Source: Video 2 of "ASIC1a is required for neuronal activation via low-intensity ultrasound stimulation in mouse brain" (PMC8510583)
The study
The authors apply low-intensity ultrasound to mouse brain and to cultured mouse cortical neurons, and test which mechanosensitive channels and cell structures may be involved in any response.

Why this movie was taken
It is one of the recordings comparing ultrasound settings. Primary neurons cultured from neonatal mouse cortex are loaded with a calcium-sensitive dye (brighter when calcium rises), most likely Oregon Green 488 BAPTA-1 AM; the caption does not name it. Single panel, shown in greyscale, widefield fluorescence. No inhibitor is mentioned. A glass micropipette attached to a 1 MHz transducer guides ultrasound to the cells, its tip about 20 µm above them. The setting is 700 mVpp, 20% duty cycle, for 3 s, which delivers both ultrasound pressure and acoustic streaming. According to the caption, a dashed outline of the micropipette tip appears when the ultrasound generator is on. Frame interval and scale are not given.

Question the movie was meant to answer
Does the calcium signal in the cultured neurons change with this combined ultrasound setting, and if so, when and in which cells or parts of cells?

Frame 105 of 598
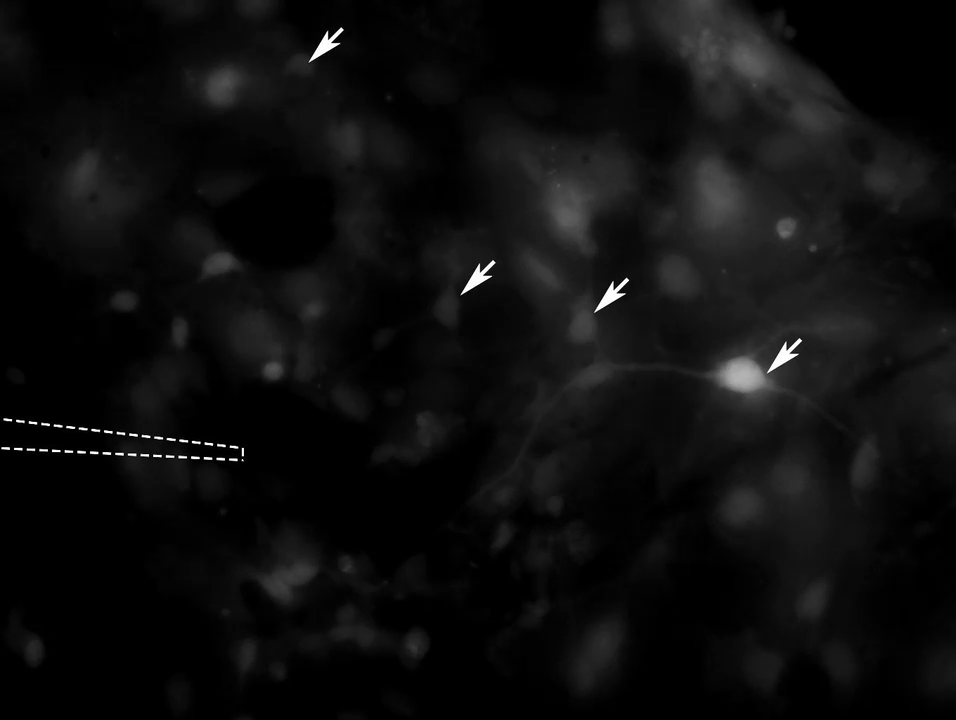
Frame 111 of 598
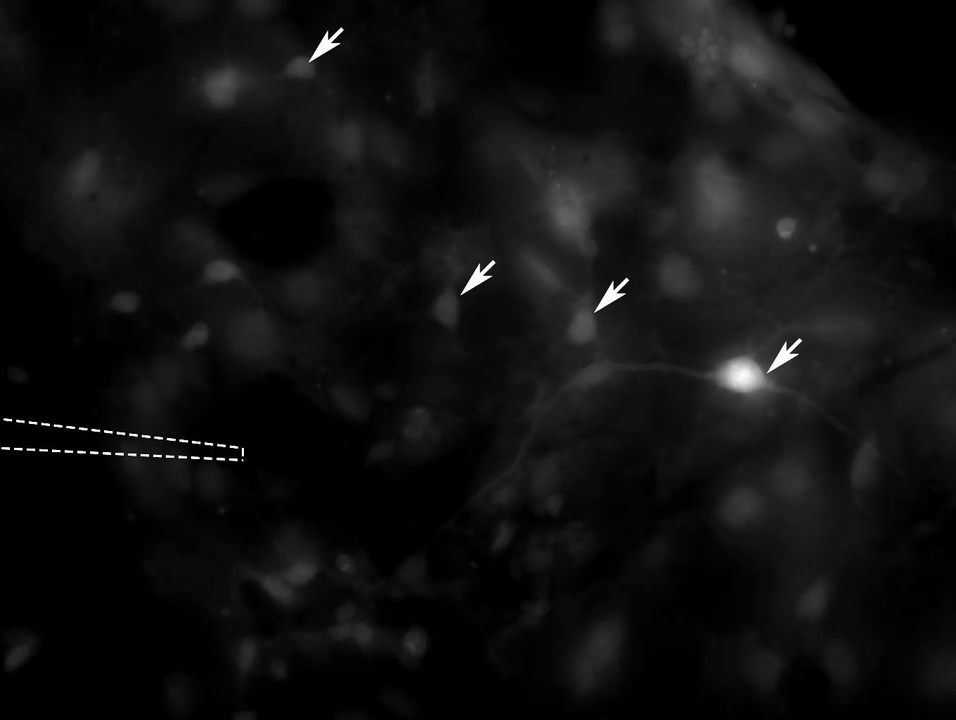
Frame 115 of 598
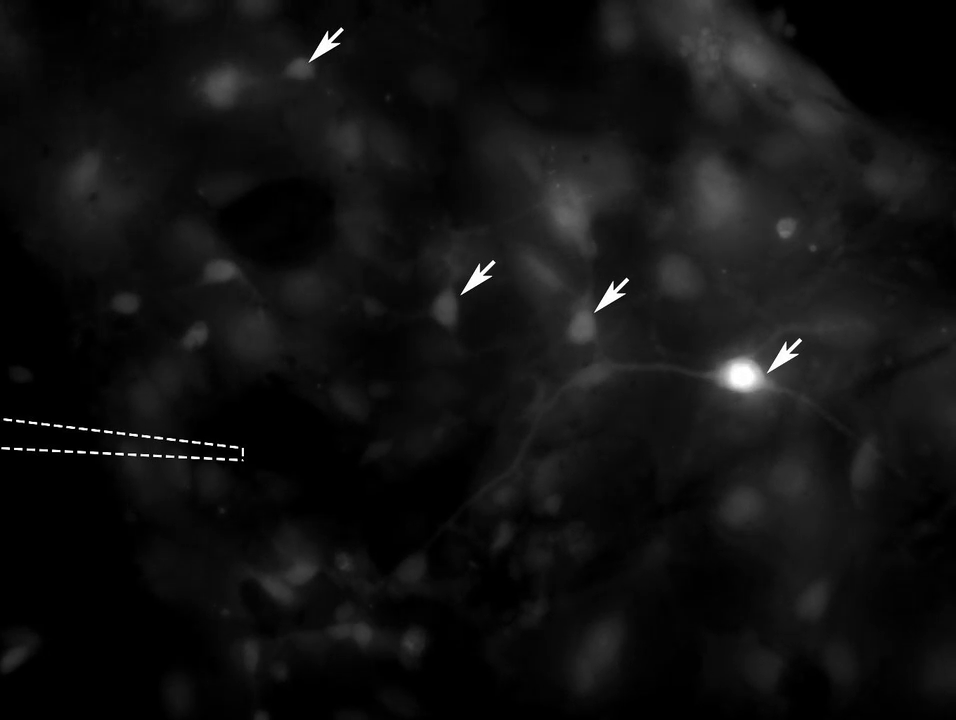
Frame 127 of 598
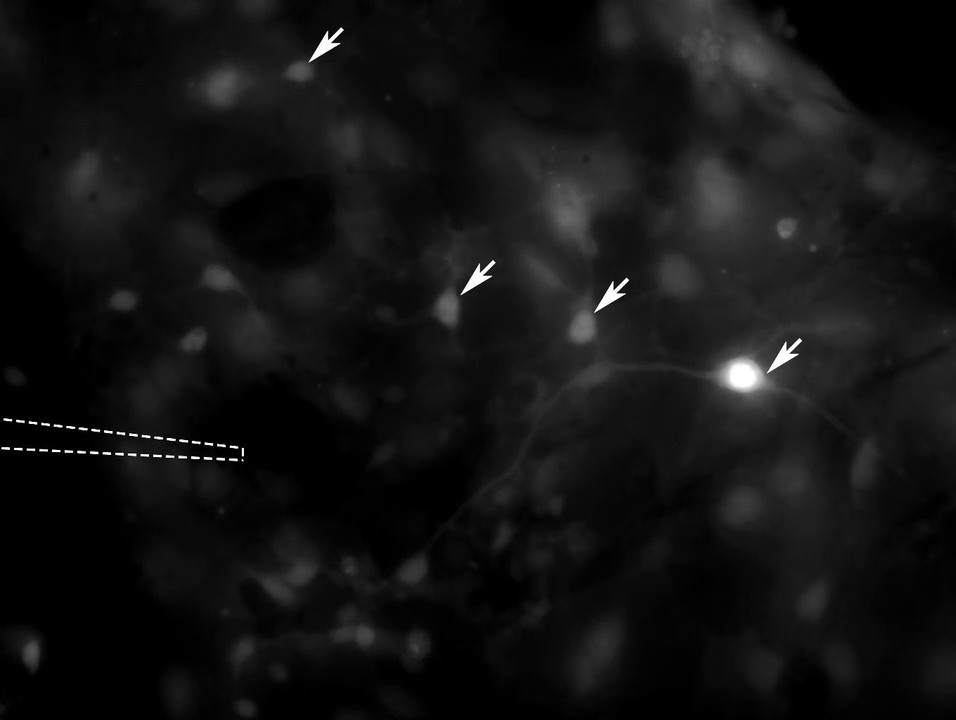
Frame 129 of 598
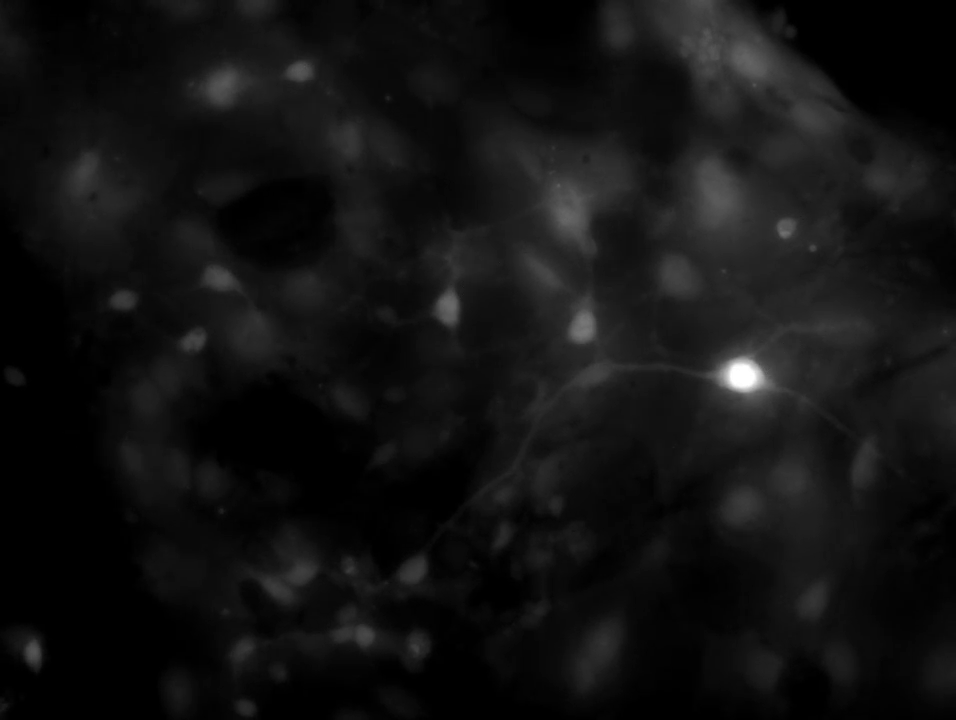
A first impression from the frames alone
The drawn ultrasound outline may lag the real mechanical stimulus, so most of the later filling would follow the end of the flow. Frames and notes: loose bodies are already gone and the first neuron is brighter by 102, before the outline is drawn. The displaced somata spring back between 119 and 122, before the outline disappears by 129. Onset and recoil therefore both come early, as they would if the overlay were shifted a few frames late. Inference: if so, the mechanical push ends near 120 and the slow rises peaking at about 142 to 182 run largely without it. That would favour a cell-intrinsic or synaptic after-process over continuing channel opening by flow. It would also shift the frame-rate estimate slightly. Flow that weakens under constant drive is the main alternative.

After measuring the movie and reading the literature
Drawn ultrasound marker disagrees with tissue movement
In this one movie the drawn outline that marks "ultrasound on" appears one camera image after the cells start to move and stays for about nine movie frames after nine tracked cells and cell-like bodies start to spring back, so part of the neurons' calcium rise comes after the push seems to have ended.

Neurons under a streaming pipette are pushed as well as insonated, so the cells themselves record when force acts. I used that to test the drawn outline in Video 2. The limit comes first: there is no trigger log, so the off-time is inferred from tissue, in one movie.

The outline is present from frame 104 to 128. By 102 the tissue has moved (548 of 697 patches against 19 of 798 just before), loose bodies have gone, and the far neuron is 27% brighter. Only three of five file frames are new, so this lead is one acquired image. The other end differs more. Of 12 tracked objects nine were usable, and all nine begin to relax by frame 120; their median displacement is 57% of plateau at 120, 31% at 122 and 12% at 129. No extra movement marks the outline's disappearance. The apparent push thus occupies about 17 to 20 frames against 25 drawn. A simple late shift does not explain both ends.

Some measurements go against a clean switch-off. Patch counts do not single out 119 to 120, and the mean grid displacement falls gradually, so I claim the release for the nine bodies, not the whole field. Video 3 shows no recoil at its outline end, so recoil is not a general clock. Fading flow or a partial drive failure stays possible.

The lag was absent in the only other movie where it could be tested: in Video 3 motion follows the outline by one image. If these files share 10 frames per second, as outline timing in Videos 1, 3 and 4 suggests, the push lasted about 1.7 to 2.0 s, not the captioned 3 s. The text cites the same movie for 1.5 s.

The biology is modest. At 119 the far neuron is at 98% of peak but clipped; N3 is at 80%, N2 66%, N1 58% and a low neuron 35%, peaking at 142 to 183. So four of five clearly keep rising. Across the release N2 and N3 hold nearly the same slope, N1 slows about threefold and the low neuron speeds up. This is mixed, and it cannot separate store release, synaptic activity, slow clearance or lasting channel opening. The paper already plots neurons peaking after the stimulus and a response to 1 s; the nearest opened paper finds the same kind of delayed peak. What remains is a correction: time calcium in this movie to tissue movement. Fig 3 and Fig 3-supp 1 were not opened.

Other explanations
1. Flow weakened, or coupling/amplifier partly failed, under a drive still on (about 20%). For: gradual grid decline and motion at 117->119; no log. Against: 9 of 9 bodies release in the same image interval after being displaced up to 119.
2. Whole overlay simply shifted late, as first proposed (under 10%). Against: 2-3 frames late at the start, about 9 at the end.
3. Push was the nominal 3 s and this file plays faster (about 20%; compatible with a misplaced outline). Needs about 0.15-0.18 s per frame and an onset at 15-18 s instead of 10 s. Frame ratios are unaffected.
4. Ultrasound pressure continued after streaming stopped (about 5%). Would be invisible here; one transducer makes both.
5. Encoding/duplicate frames (under 3%). They limit precision to 1-2 frames, less than the 9-frame mismatch.
6. Late calcium rises are motion or refocus artefact (about 10% for N1 and low neuron, less for N2, N3). Median displacement is about 6% of plateau by 135, while N1 and low rise until 172-183.

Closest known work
Nearest opened: PMC8789820 (passages): mouse cortical neurons, 500 ms focused ultrasound, onset delay about 200 ms, maximum response time about 1.7 s, calcium- and voltage-gated amplification, little effect of AP5/CNQX. Same: response peaks after the stimulus ends, attributed to a cell-intrinsic pathway. Differs: no streaming pipette, no tissue recoil used for timing. PMC8510583 (source, opened): same movie, plots rises outlasting the stimulus. PMC8979621 (opened, passages): leech depolarisation outlasting ultrasound. PMC10988671 (opened, passages): review of the pipette method, no timing check in what I read. PMC7856903 and PMC7804118 (abstracts only): cell deformation and restoration under streaming; streaming shear and pulse length for Piezo1. Left as new: only the frame-level mismatch between outline and tissue movement in Video 2.

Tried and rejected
Grid tracking first failed on a library argument; against frame 145 it was noisy from bad matches and brightness change. Individual tracks replaced it, 9 of 12 kept. Patch-motion counts alternate with frame interval and do not single out 119->120; the gradual grid mean also shows no sharp step. The offset claim therefore rests on the selected tracks. Constant-shift model rejected. My earlier statement of no kink in any calcium trace was too broad: it holds for N2 and N3 only.

